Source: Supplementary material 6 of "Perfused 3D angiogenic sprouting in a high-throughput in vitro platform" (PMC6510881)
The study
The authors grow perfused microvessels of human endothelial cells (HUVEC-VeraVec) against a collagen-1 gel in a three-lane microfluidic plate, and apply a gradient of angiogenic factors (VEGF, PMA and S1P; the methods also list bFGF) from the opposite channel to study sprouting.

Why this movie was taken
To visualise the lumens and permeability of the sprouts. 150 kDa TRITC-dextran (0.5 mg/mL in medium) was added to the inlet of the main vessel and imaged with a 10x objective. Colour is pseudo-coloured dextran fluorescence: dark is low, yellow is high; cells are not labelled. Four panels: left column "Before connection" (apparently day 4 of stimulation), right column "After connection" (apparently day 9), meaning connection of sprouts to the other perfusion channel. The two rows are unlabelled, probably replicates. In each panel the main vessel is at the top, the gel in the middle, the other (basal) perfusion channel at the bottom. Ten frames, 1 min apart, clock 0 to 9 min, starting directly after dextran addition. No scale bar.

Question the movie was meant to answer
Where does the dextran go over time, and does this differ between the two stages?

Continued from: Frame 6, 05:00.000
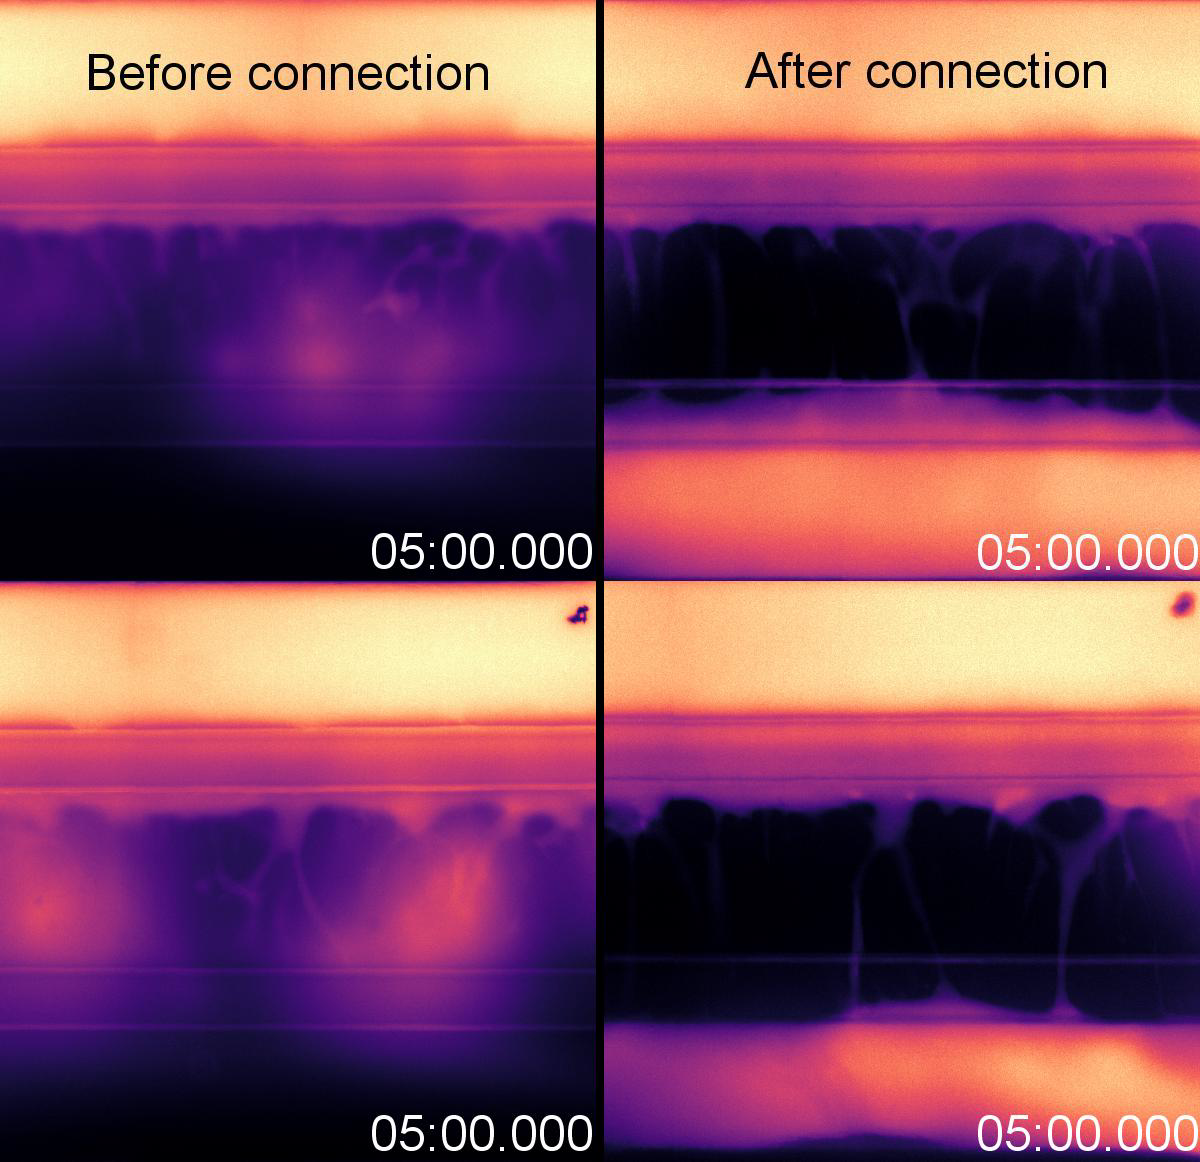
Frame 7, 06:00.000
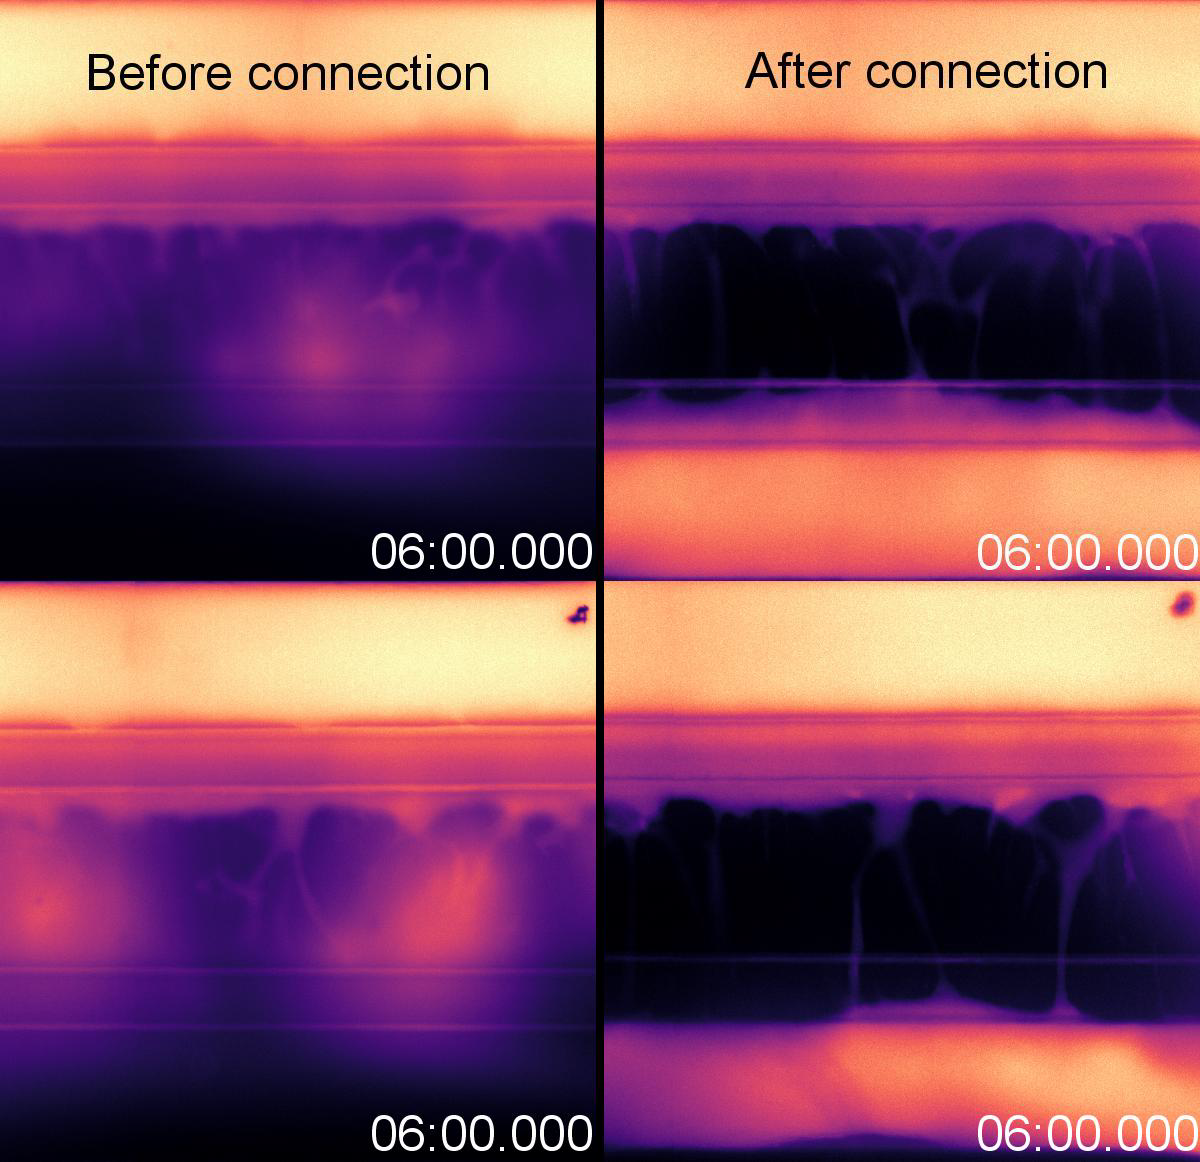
The connected sprouts and flow along the channel have now loaded the upper replicate's basal channel almost uniformly. Most of its remaining unevenness fades this minute, though it stays somewhat dimmer than the main vessel, probably because the incoming dextran mixes with tracer-free medium. With the pool this even, its pattern no longer reveals where tracer enters. In the lower replicate, the whole channel brightens again but stays patchy, so delivery continues with incomplete mixing. If medium exchanges this readily through open lumens, connection probably also weakens the angiogenic gradient that guided the sprouts, although no growth factor is imaged here.

The collagen between the central connected sprouts stays dark, but the haze at the field edges intensifies in both replicates, most in the lower one. It spreads inward from near the parent vessel, so some outer wall, or one beyond view, keeps leaking.

Unconnected sprouts continue to lose tracer. Haze thickens through the whole upper gel and in most of the lower one, and the margins push farther past the gel's basal border. In the lower replicate the basal glow rises fastest beyond the cloud at the field's edge. The basal channels nevertheless stay far dimmer than after connection, so this matrix route still delivers much less dextran than the connected lumens.

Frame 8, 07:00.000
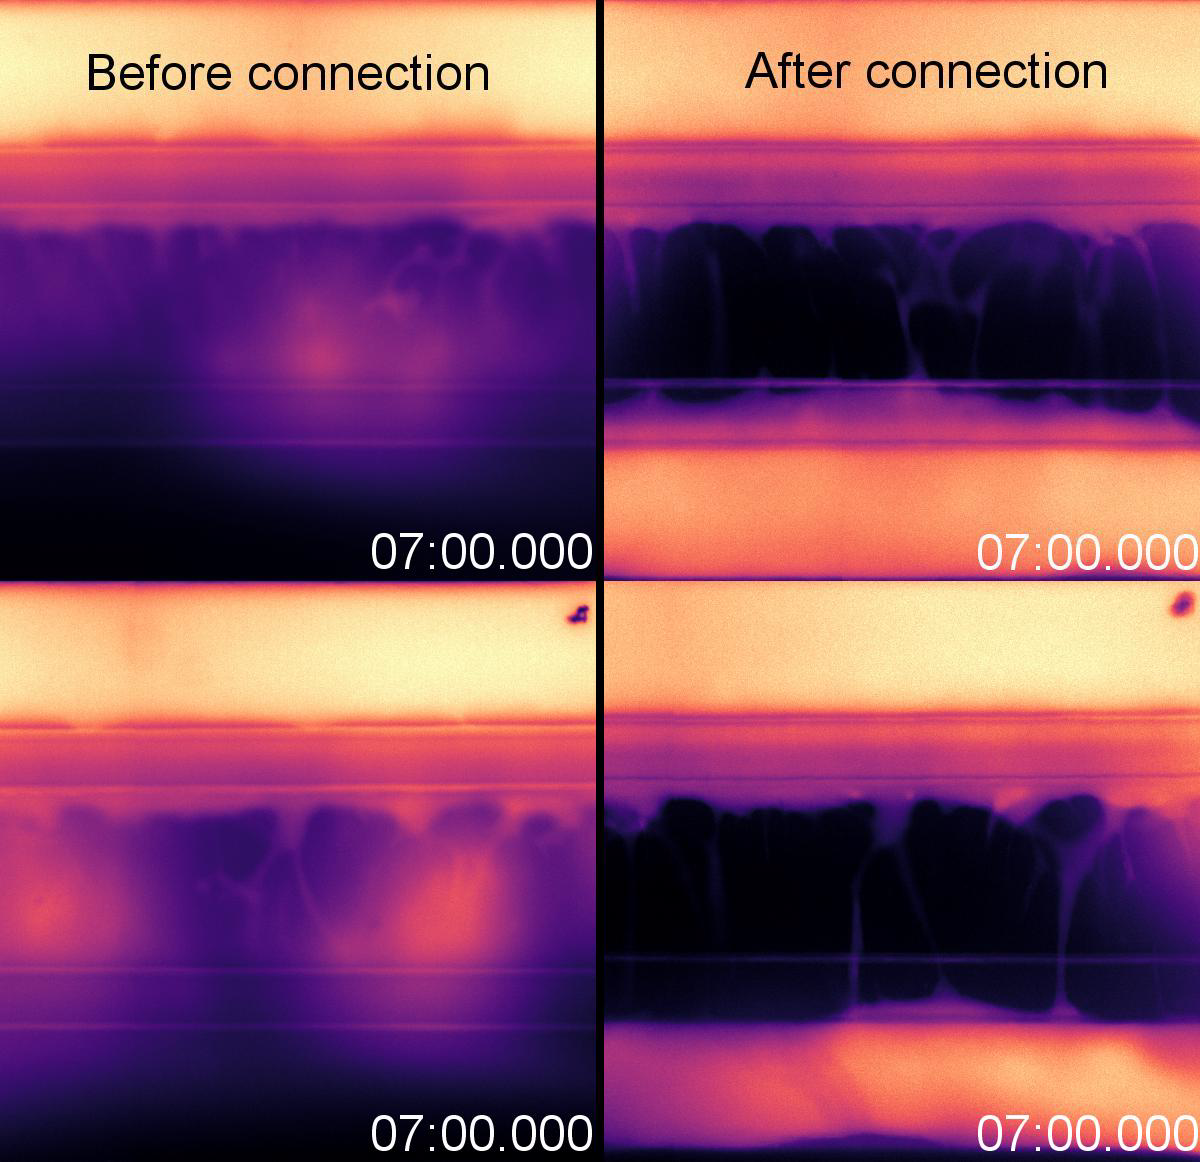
Unconnected sprouts are still adding dextran to the collagen, not merely redistributing what has escaped. In the upper replicate, the cloud's centre and the whole gel brighten by about as much as in the preceding minutes, and the margin moves further into the basal channel. The branched sprout beside the cloud becomes harder to distinguish, probably because tracer in the surrounding matrix is closing the contrast with its lumen, rather than because the lumen is collapsing. In the lower replicate, gain within the gel is slower than in the first minutes, as expected when tracer builds up around persistent leaks, but the basal channel keeps filling, fastest beyond the cloud at the field's edge. Slow interstitial flow could carry it there along with diffusion, and a source beyond the view could add to it.

The connected upper basal channel is nearly steady and evenly loaded; the lower one stays patchy and brightens a little. The collagen between the central sprouts is still dark, which strengthens the case for retentive walls there, but not for a particular junctional mechanism. At the field edges of both replicates the haze keeps growing, so this retention does not extend to every sprout or wall.

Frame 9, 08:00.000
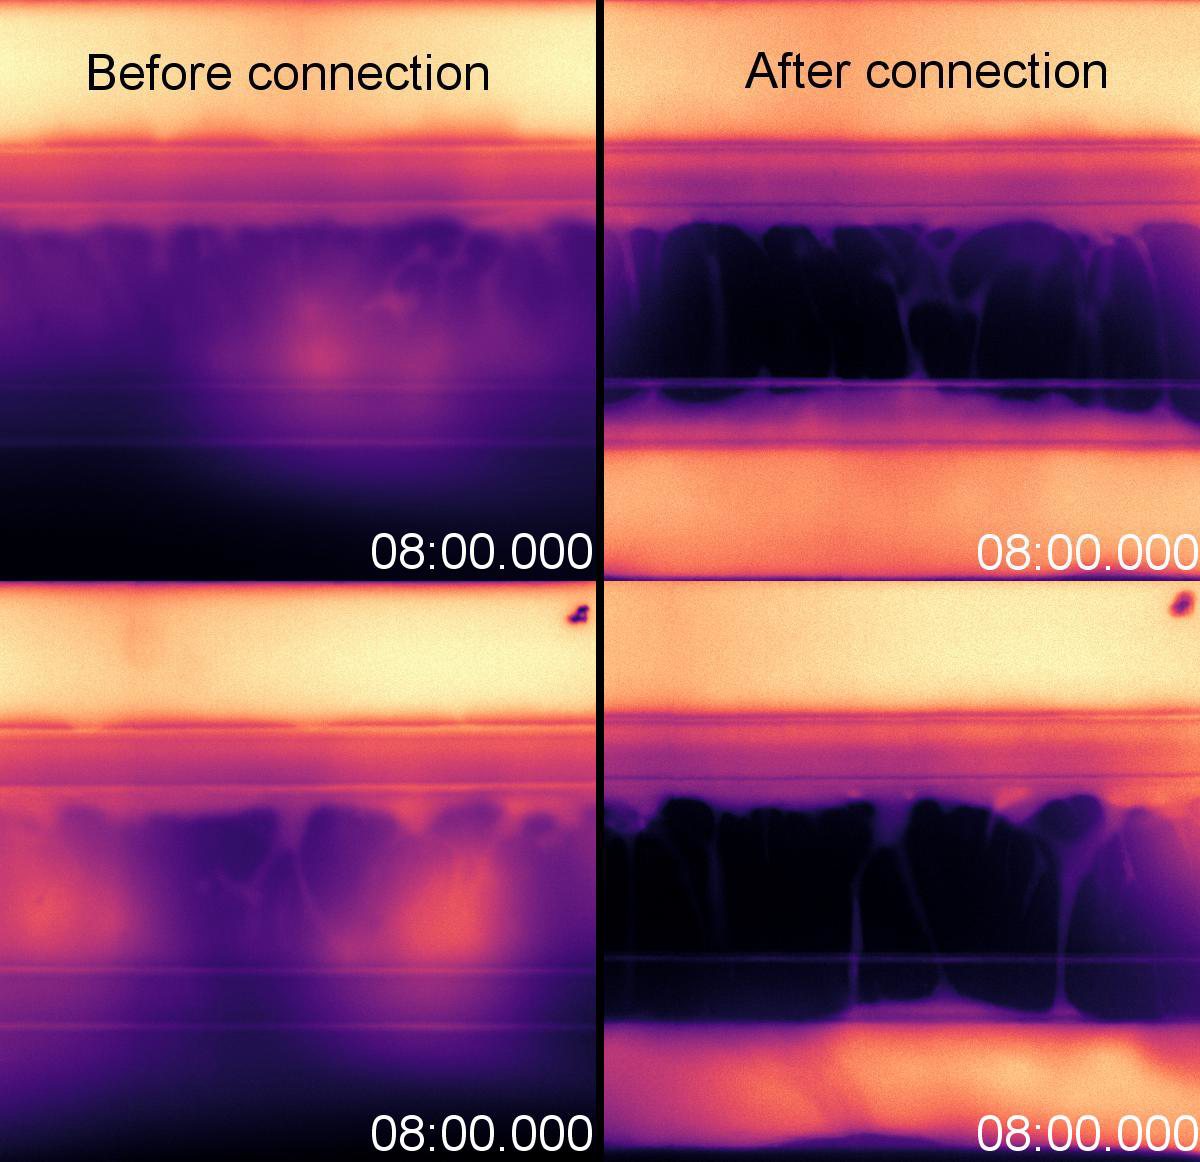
The connected system is still filling in the lower replicate. Dextran brightens the dimmer end of its basal channel, while the area beyond the widest sprout stays strongest, so the sprouts probably still deliver tracer faster than the channel clears or mixes it. The upper basal channel is already evenly loaded and barely changes.

The collagen between the central spanning sprouts remains dark, but the haze at the lower replicate's edge brightens and reaches further toward the widest sprout. The gradient rises toward the field's edge and the parent vessel, which points to a leak from the outermost sprout, the parent wall or a source beyond view, not from the widest sprout's wall. Haze at both edges of the upper replicate grows too. Retention thus probably varies between sites even at the later stage.

Unconnected sprouts keep leaking. The upper gel brightens throughout, and the lower cloud at the field's edge gains a brighter inner flank, which suggests renewed or additional escape there. Dextran still crosses mainly through matrix. In the lower replicate it now reaches the far side of the basal channel beyond that cloud, whereas the far side stays almost dark in the upper one.

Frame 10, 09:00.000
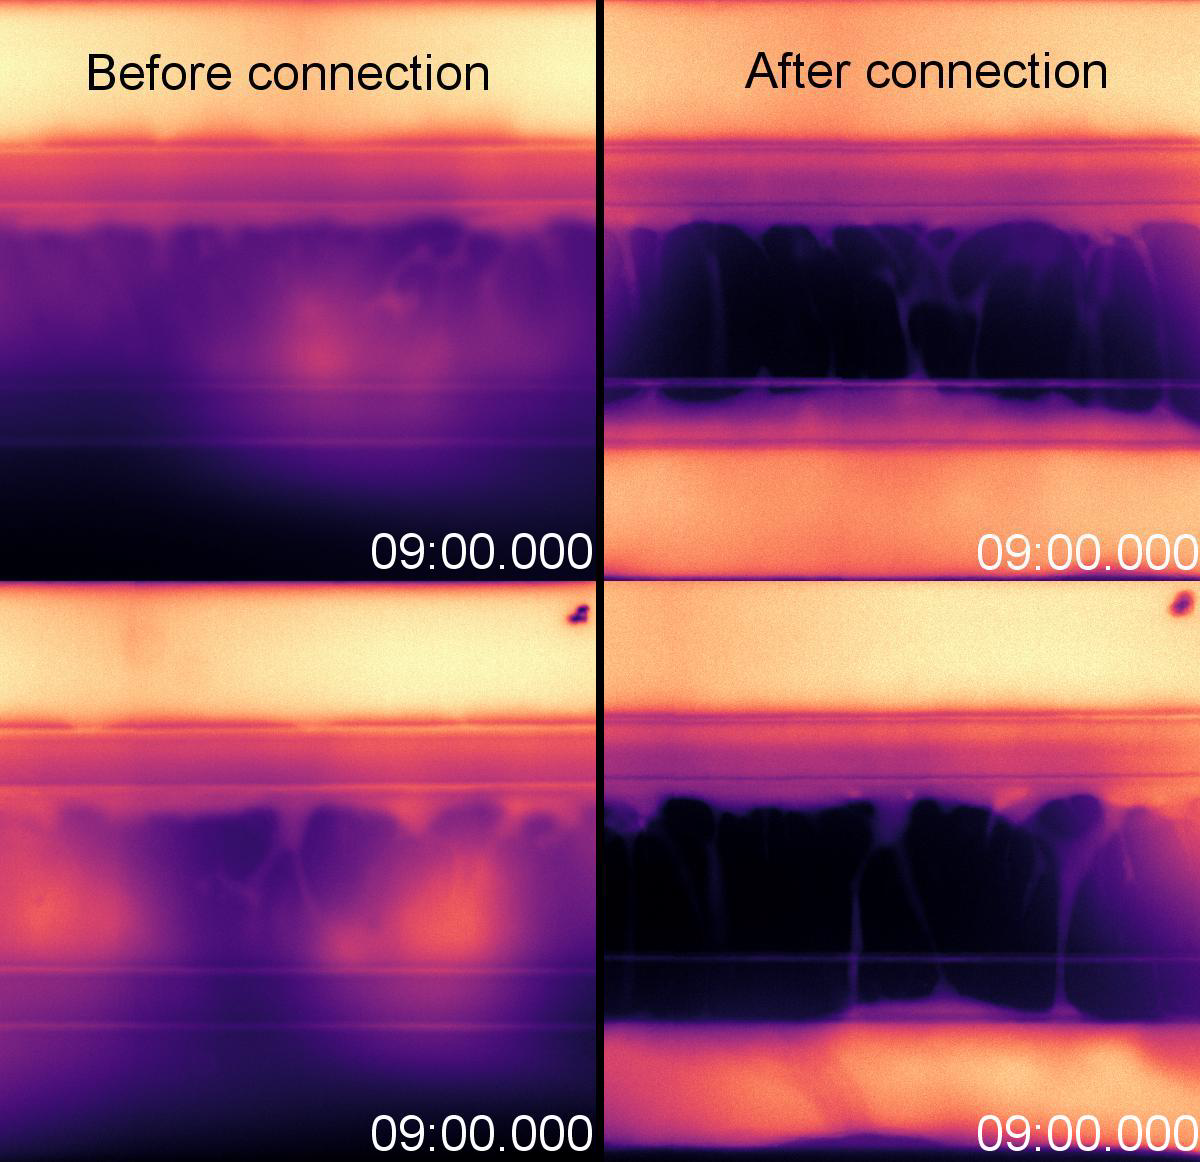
Before connection, one leak surges: in the lower replicate, the focus at the end of the long sprout arm, which had faded earlier, brightens abruptly within this minute. Such a local pulse probably reflects a brief rise in flow through that lumen or a reopened gap at its tip, and a steady leak would not explain it. The other clouds keep brightening around the same sites, and tracer continues to spread into the basal channel, most clearly at one end of the lower replicate.

The connected sprouts keep the upper basal channel evenly loaded, and the dimmer end of the lower one brightens further, so delivery still exceeds clearance there. Haze intensifies by the lower replicate's outermost sprout, and in the upper replicate at both field edges and beneath part of the main vessel, while collagen between the central spanning sprouts stays dark. Local leakage therefore persists at the later stage.

Over nine minutes, then, dextran mainly enters the matrix before connection and mainly passes through lumens into the basal channel afterwards. An open outlet that relieves pressure, and wall maturation over the extra days, could both contribute; without pressure measurements or junction labels, this movie cannot separate them.

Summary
Endothelial cells have invaded collagen from the main vessel as branched sprouts, many with open lumens continuous with it. At 0 min dextran already outlines these lumens at both stages. Before connection, tracer escapes around a few distal sites, probably immature tips or loose junctions. The clouds widen and merge by 2 min and keep brightening to 9 min, so supply continues throughout. By 5–9 min haze occupies most of the upper gel and two large regions of the lower one. Some tracer then spreads into the basal channel, reaching about a third of the main vessel's displayed signal at one end of the lower replicate by 9 min and less elsewhere.

After connection, spanning sprouts apparently act as conduits. Tracer is in the basal channel at 0 min, spreads by 2 min, and fills the upper channel almost evenly by 5–7 min; the lower channel stays patchier but brightens through 9 min. Collagen between the central sprouts stays dark, while haze grows at the field edges, near outer sprouts and the parent vessel, from 3–4 min in both replicates. Early arrival suggests pressure-driven flow, with mixing along the channel. An open outlet and wall maturation could both reduce leakage.

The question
The movie answers where dextran goes clearly, and why only partly. Before connection it goes from lumens into collagen, with much less reaching the basal channel, late and through the matrix (0, 2, 5 and 9 min). After connection it goes mainly into the basal channel, leaving central collagen dark (0, 2 and 5 min), although growing edge haze shows that retention is incomplete (4, 7 and 9 min). The stages therefore differ in both replicates. In another microfluidic model, connected HUVEC sprouts likewise carried 70 kDa dextran across a gel without visible leakage [PMC8876009]. Because tracer was already present at 0 min, its first passage was missed, and sources beyond the view may contribute. Without pressure measurements, junction labels or age-matched unconnected sprouts, permeability cannot be separated from changed flow or age.

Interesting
Early leak sites align with later spanning sprouts: the upper central cloud, and two sites in the lower right cloud. The lower left cloud lies near a faint spanning sprout with a dim patch beyond its end. A shared landmark in the main vessel and a similar branching trunk suggest that the lower panels show one device at both stages, so leaky leading sprouts may become conduits. Confidence is moderate for the lower row and low for the upper; daily imaging of labelled vessels with brief dextran pulses would test it.

One leak is not steady. In the lower replicate before connection, the focus at the end of a long sprout arm fades from 1 to 5 min, then brightens abruptly at 9 min while its neighbours change smoothly. This suggests that flow through single blind lumens, or gaps at their tips, can vary over minutes. I am confident of the change, less of the cause; faster imaging with flow-tracking beads would test it.

Before connection, collagen near the main vessel often stays darker than collagen around distal sprouts, clearest in the lower replicate. This suggests that walls near the parent vessel seal better than distal ones. I am fairly confident of the pattern, less of the cause; VE-cadherin staining and local permeability measurements would test it.

After connection, a sharp boundary separates bright basal fluid from dark central collagen through 9 min. Endothelial cells probably cover that face: the study's two companion brightfield series show cells emerging from crossing sprouts and carpeting the basal channel, while the sprouts in the gel become sparser. Opposing flow or slow diffusion could still contribute here. Confidence is moderate; stain the cells, then add dextran to the basal channel under equal pressures, with cell-free gel as a control.

